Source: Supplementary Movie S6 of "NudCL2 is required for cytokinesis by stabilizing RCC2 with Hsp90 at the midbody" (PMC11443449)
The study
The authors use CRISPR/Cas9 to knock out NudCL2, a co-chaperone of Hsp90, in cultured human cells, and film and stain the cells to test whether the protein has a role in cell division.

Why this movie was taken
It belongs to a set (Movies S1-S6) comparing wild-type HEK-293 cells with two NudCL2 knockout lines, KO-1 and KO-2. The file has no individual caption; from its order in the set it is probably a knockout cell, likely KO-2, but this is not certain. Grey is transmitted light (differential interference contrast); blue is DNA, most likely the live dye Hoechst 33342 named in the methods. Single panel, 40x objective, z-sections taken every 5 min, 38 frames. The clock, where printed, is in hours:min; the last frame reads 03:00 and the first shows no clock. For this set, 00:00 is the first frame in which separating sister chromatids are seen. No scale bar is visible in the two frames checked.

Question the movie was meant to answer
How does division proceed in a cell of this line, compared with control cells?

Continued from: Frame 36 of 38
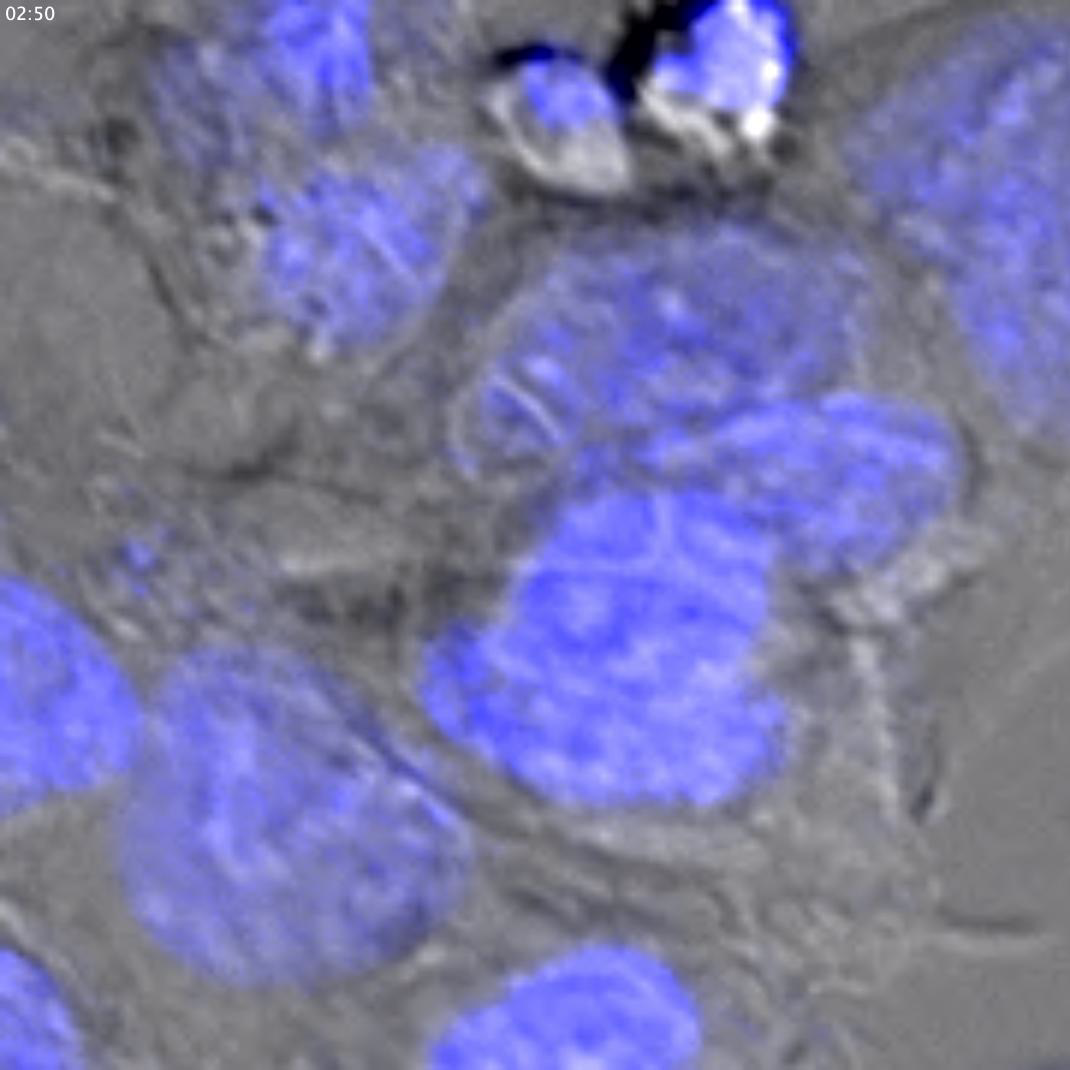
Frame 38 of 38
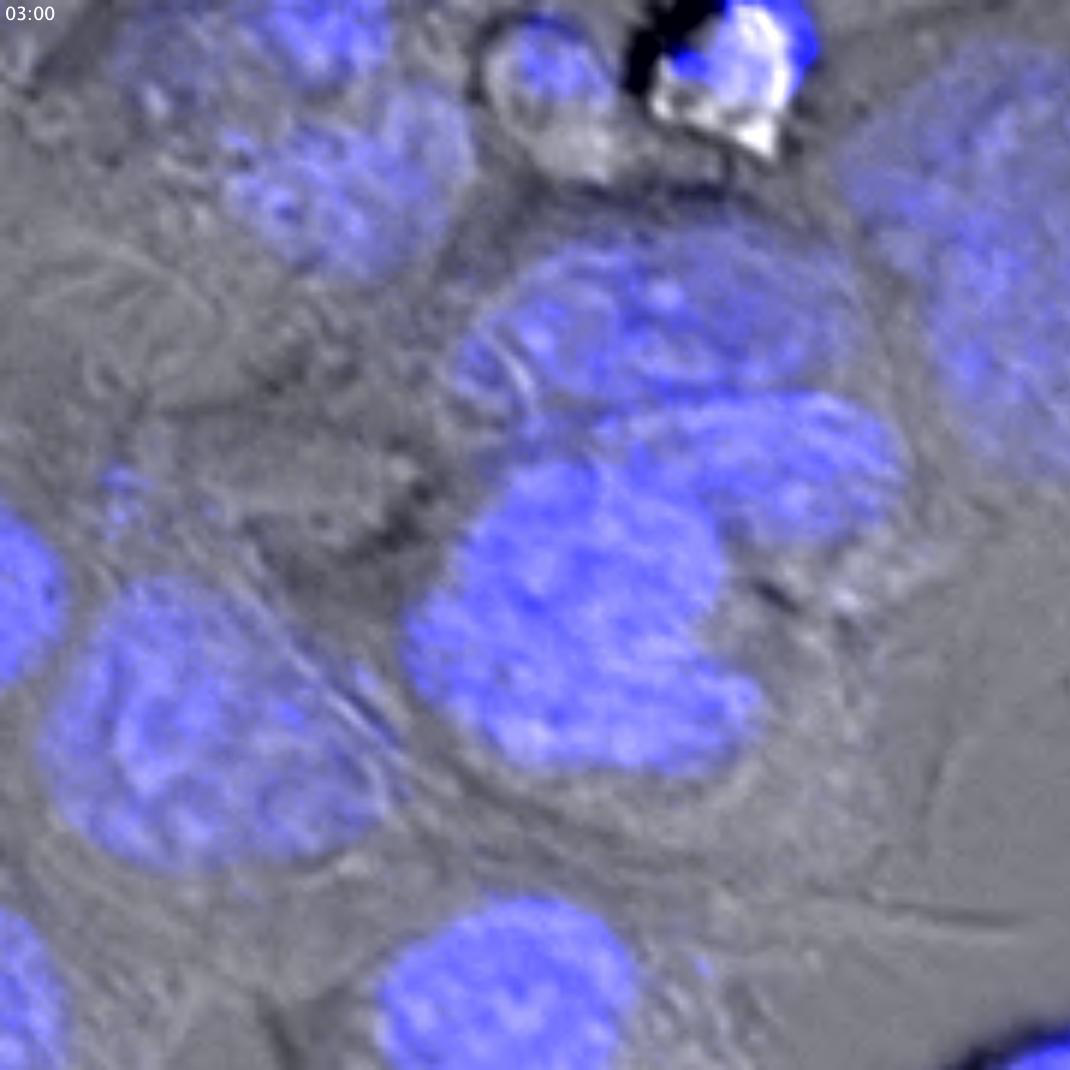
The daughters' two nuclei end the film side by side as one bilobed mass. The hollow on its right deepens into a bay by 03:00, while its left notch shallows and the line across it fades. This now resembles the frame marked 02:00 more than any earlier frame does, in the bay, the filled left space and the curved line on the upper nucleus. That frame was therefore probably recorded later and misplaced, and the cells were changing gradually. Shifting of one nucleus over the other, crowding, or cytoskeleton gathered in the bay could deepen it.

The lower-left neighbour's nucleus flattens along the cell border, probably under pressure from cells around it. Its small chromatin body now looks like several specks, so a single micronucleus is less certain.

The cell therefore segregated its chromosomes and furrowed. The contact border was lost between 00:30 and 00:40, and two nuclei then stayed in the place of the former pair for the rest of the film. Failed cytokinesis leaving one binucleate cell is the best reading. It is not proven: no membrane or midbody marker is present, one step in the film has a display change, and a line crossed the nuclei for much of the time. This cell alone cannot show what NudCL2 loss does.

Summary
In a dividing human cell, the spindle parts the sister chromatids and an actomyosin ring then pinches the cell, leaving a bridge to be cut at abscission. NudCL2 helps Hsp90 stabilise client proteins, including LIS1 and myosin-9 (PMC7360774) and cohesin subunits (PMC6339671), so its loss could affect any of these steps. Here a rounded HEK-293 cell, probably a knockout, holds an aligned metaphase plate about 5 min before 00:00. By 00:05 its chromosomes have parted and a deep furrow divides two similar-sized daughters, whose cortex blebs briefly. By 00:25 they press together along a sharp border. That border loses more than half its contrast by 00:35 and cannot be followed by 00:40. From 00:45 a single outline surrounds both chromatin sets. When display and focus change at 01:00, two overlapping nuclei lie inside that outline, beneath two interphase nuclei that were already there. They stay together as one bilobed mass to 03:00. The frame marked 02:00 is probably a later frame out of order, so the abrupt rearrangements around it are not cell behaviour.

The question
Division runs normally as far as can be seen through anaphase and furrow ingression, without an obvious segregation error (frames 1–7). The likely defect comes afterwards: the daughters' border disappears (frames 8–10) and two nuclei remain in what looks like one cell (frames 14–38). This favours furrow regression and a binucleate cell. It is not proven, because membranes and midbody are unlabelled, flat overlapping cells could hide a border, and a line crosses the nuclei in many frames. Companion films agree. In the two that by order should be wild type, the daughters move apart on a visible bridge, still present at 02:20 in one and 02:35 in the other. In the other labelled film, probably the first knockout line, the daughters come back together and end as two nuclei with no visible border. Attribution to NudCL2 still needs many cells and rescue.

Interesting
1. The furrow ingresses deeply before the border is lost (00:05 to 00:40), so ring assembly and early contraction work, and the weak step is probably holding or maturing the bridge. Reduced myosin-9 or a failed midbody are guesses. Confidence in border loss is good, in its cause low. Test: label membrane, RhoA, anillin and midbody proteins in wild-type, knockout and rescued cells.

2. The metaphase plate sits off-centre by roughly a quarter of the cell radius (frame 1), but the probable wild-type companion's plate is at least as far off. The offset is therefore no evidence for weakened LIS1. Test: track plates and spindle poles in 3D across lines.

3. The paired nuclei develop a deep bay facing the cytoplasm (about 02:40–03:00), and one nucleus in the other labelled probable knockout film does too. A binucleate cell would hold two centrosomes, whose microtubules may gather there and press in; overlap of two nuclei could also outline the bay here. The shape is likely real, the cause uncertain. Test: label lamin, tubulin and centrosomes, then depolymerise microtubules.

4. A neighbour carries a small chromatin body that buds, separates and seems to rejoin its nucleus, then lies clear and looks like several specks by 03:00. It may be a micronucleus or a nuclear bleb. Confidence is moderate for extra-nuclear chromatin, low for its origin. Test: image lamin and centromeres in 3D and count across lines.

